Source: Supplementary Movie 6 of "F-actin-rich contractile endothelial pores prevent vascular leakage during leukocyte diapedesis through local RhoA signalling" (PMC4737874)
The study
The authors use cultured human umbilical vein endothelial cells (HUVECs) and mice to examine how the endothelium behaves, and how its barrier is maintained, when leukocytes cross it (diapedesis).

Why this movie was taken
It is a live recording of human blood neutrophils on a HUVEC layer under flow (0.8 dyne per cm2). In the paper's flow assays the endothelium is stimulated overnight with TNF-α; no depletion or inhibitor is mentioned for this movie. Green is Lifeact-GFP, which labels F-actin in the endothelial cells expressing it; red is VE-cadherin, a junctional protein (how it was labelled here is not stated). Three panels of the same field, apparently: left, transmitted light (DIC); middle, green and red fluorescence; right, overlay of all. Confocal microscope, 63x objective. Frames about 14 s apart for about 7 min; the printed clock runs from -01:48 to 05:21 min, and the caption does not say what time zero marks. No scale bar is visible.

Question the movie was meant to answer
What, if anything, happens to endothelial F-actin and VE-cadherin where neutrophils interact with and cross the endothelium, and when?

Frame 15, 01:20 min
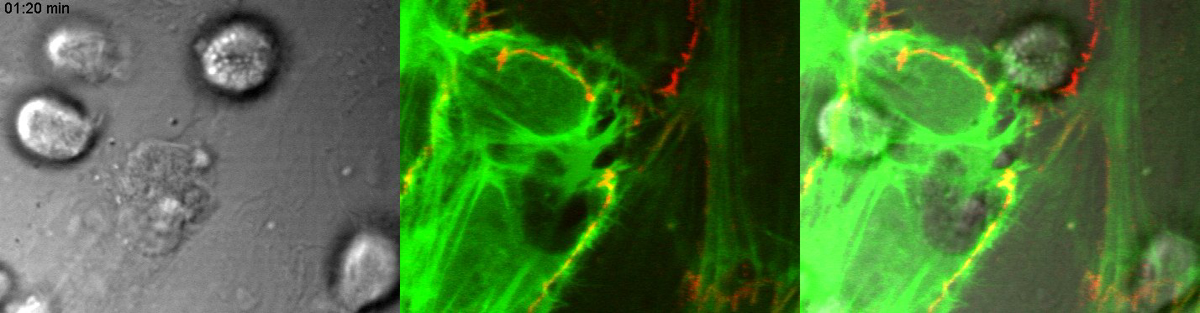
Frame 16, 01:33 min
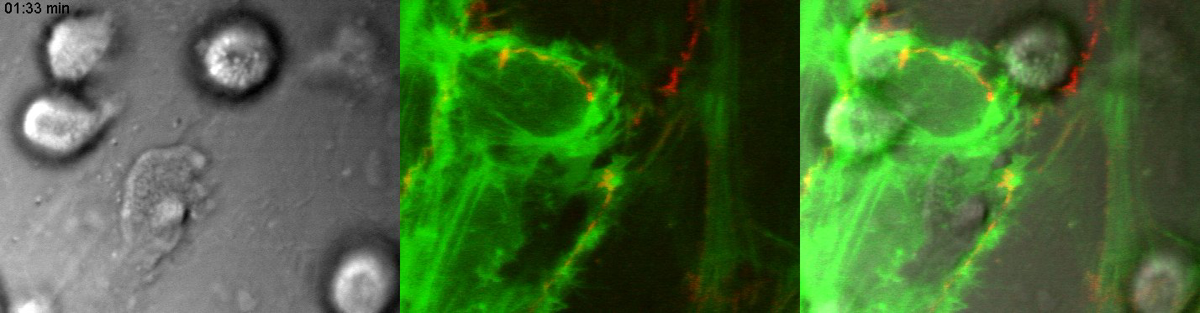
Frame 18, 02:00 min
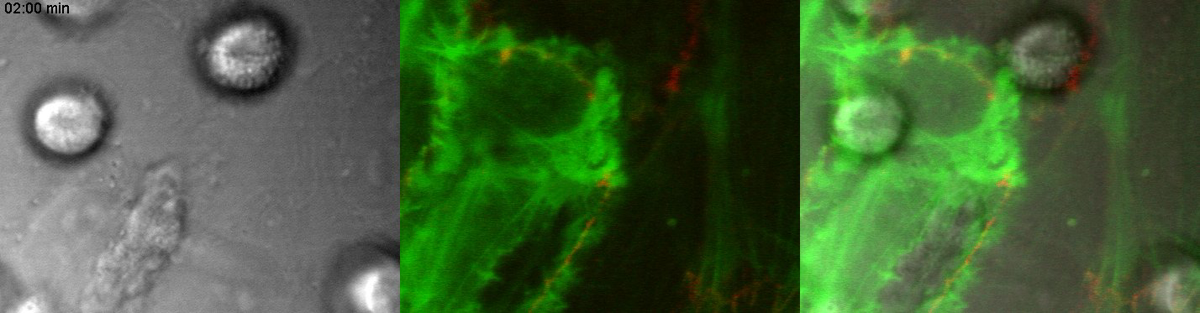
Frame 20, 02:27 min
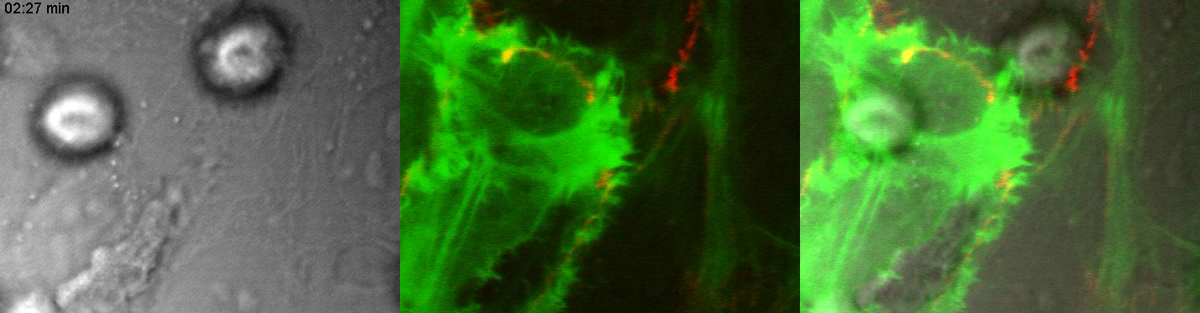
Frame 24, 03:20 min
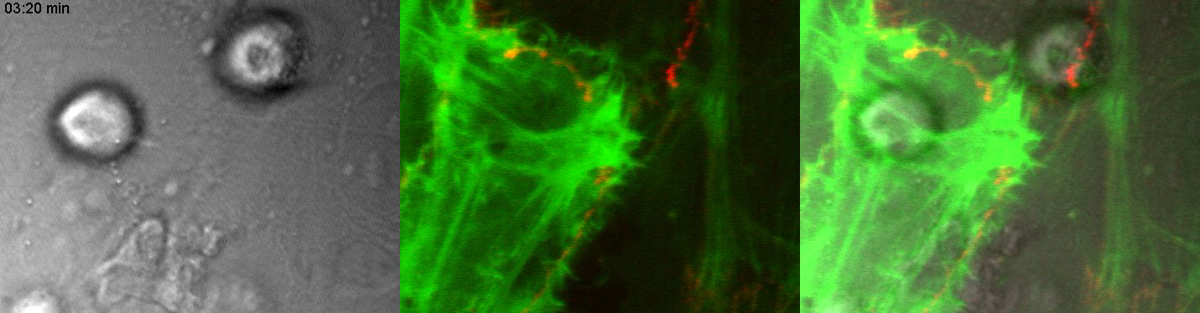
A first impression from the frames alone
The corner recoils, then re-advances as a dense, spiky actin patch that outlasts the gap by about three minutes without clear VE-cadherin bridging. Seen: the tip rounds and withdraws at frames 16-17. A swirled Lifeact patch fills the slit by 18 and spikes extend outward from 19-20. VE-cadherin stays weak across the former gap to the end. Inference: two closure mechanisms may act in turn, first constriction or release of tension, then protrusion that overlaps the neighbour. The barrier may be mechanically sealed by overlapping lamellae well before the adherens junction is rebuilt, leaving a time window in which the site is closed but weakly adhesive.

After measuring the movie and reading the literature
Vessel cell refills its gap before junction returns
In one recorded event, the edge of a vessel-lining cell that was displaced by a passing white blood cell grew back over the hole within about a minute, while the junction protein VE-cadherin was still sparse there three minutes later, a sequence that published work on gap closure already describes in large part.

What cannot be tested comes first: this movie has no Rho, Rac or Arp2/3 readout, no membrane marker, no leakage or adhesion measurement, no z-stack, and a neighbour too dim to show overlap. Sealing, overlap, weak adhesion and two successive mechanisms are therefore inference. Everything below rests on one crossing, 1 of 1 followed.

A neutrophil opens two slits at the pointed corner of the bright endothelial cell and moves off beneath it. The corner's edge withdraws about 30 pixels while the slits open, earlier than first described, and returns gradually from frame 18, reaching its old line by frames 21-22 without clearly passing it. At frames 16-17 the strand between the slits disappears. The holes stay filled to the end.

The 'dense, spiky patch' is weaker. Relative to a remote edge, Lifeact rises from 1.04 before to 1.39 in frames 20-26, but relative to the adjacent cytoplasm it merely returns, from 1.26 to 1.28. When basal stress fibres are again in focus, remote-edge and whole-cell ratios are near the start. The spikes appear on other edges too and their energy is not raised at the corner. Focus change may explain much of the appearance.

The absence of VE-cadherin bridging holds, narrowed. A fragmented chain spanned the corner beforehand. Between the tracked junction ends the signal falls from 0.28 to 0.09 of end brightness, on a measure that reads 0.72-0.74 on intact junctions and 0.00-0.02 on empty cell. But those intact junctions also fall, to 66% and 42% of their start, against 32% at the site. Part of the loss is thus general: bleaching, focus or tracking. The junction ends separate from about 72 to 89 pixels and remain at 83-88. A label blind to new VE-cadherin is not excluded.

Lamellipodium-like refilling is the favoured explanation, at about 0.55, against passive return, focus change and continued contraction. The authors' model has actomyosin contraction closing the pore, yet their Discussion also says constriction precedes ventral lamellipodia that restore the junction. No figure viewed plots this later phase. Movie 1 shows one comparable edge refill, without VE-cadherin.

The idea is already published: recoil followed by lamellipodial filling of a three-cell gap, with overlap proposed to protect the barrier without added VE-cadherin binding, and Arp2/3-rich closure of neutrophil pores over minutes. Another study reports VE-cadherin resealing after passage, which argues against a general lag. What is left is a possible live delay of VE-cadherin behind covering, in one event.

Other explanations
1. Focal-plane change (main cause of the 'dense, spiky' look, about 0.4; of the refill itself, about 0.1). For: stress fibres fade in 16-26 and return at 27/30, when the Lifeact ratios fall towards the start; spikes on other edges. Against: edge retreat by frame 13 in good focus, and holes still filled in well-focused frames 27, 28, 30.
2. Passive elastic return or folded membrane (about 0.25). For: edge returns to, not past, its old line; no overshoot against adjacent cytoplasm; no membrane marker. Against: gradual return over 4-5 frames, about 1 min.
3. Continued actomyosin closure, the authors' model (about 0.15). For: Fig. 7f. Against: the edge moves outward, and RhoA is near baseline after diapedesis in Fig. 2.
4. VE-cadherin was always absent (under 0.1). Against: a fragmented bridge of 0.28 in frames 1-7, with true empties at 0.00-0.02. But it was already well below intact junctions (0.72-0.74).
5. Bleaching, focus, track slippage or a label blind to new VE-cadherin makes the lag look larger (about 0.4 that it contributes). For: intact control junctions fell to 66% and 42%; live label not stated.

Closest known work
Nearest: PMC4320108 (Breslin 2015; opened, passages). After thrombin, a gap at a three-cell junction follows sudden recoil of cortical actin fibres, then lamellipodia fill it. Most lamellipodia lack high VE-cadherin-GFP, extend past the junction belt and overlap neighbours; the authors propose that overlap may reduce permeability without additional VE-cadherin binding. Same sequence and functional idea; differs: no leukocyte.
PMC12053001 (2025; opened, passages): live Arp2/3 subunit in TNF-activated HUVEC rises after full neutrophil passage, closes the gap and continues several minutes; fixed cells show plaque-like closure with VE-cadherin clusters; attributed to ventral lamellipodia/JAIL. Differs: VE-cadherin only in fixed cells.
PMC12454053 (2025; opened, passages): JAIL re-establish VE-cadherin and reseal the gap after transmigration, in all cases for VE-cadherin-overexpressing cells. Differs: resealing rather than lag; counts against a general lag.
PMC8437435 (2021; opened, passages): Rac1/Arp3 junctional protrusions as entry sites, before crossing.
The micro-wound paper (source reference 56) was not found and not read.
Left as new: only a live VE-cadherin lag after a neutrophil crossing, 1 event.

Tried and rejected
Threshold edge was unstable, jumping onto neighbour fibres; replaced by band profiles. Whole-field phase correlation gave inconsistent drift; landmarks instead moved differently, upper and right junction ends up by about 27-37 px while the bottom red mass stayed. Fixed-box VE-cadherin ratio was confounded by that movement; replaced by the tracked strip, then checked on intact junctions and empty cell. My first claim of a Lifeact excess specific to the patch was dropped: with adjacent cytoplasm as reference it vanishes (1.26 before, 1.28 after). A first claim that flank normalisation controls bleaching was also dropped, since intact junctions fell too. Spike energy did not single out the site. The dim green speck could not be tracked. Movie 2 was too coarse to follow an edge notch.

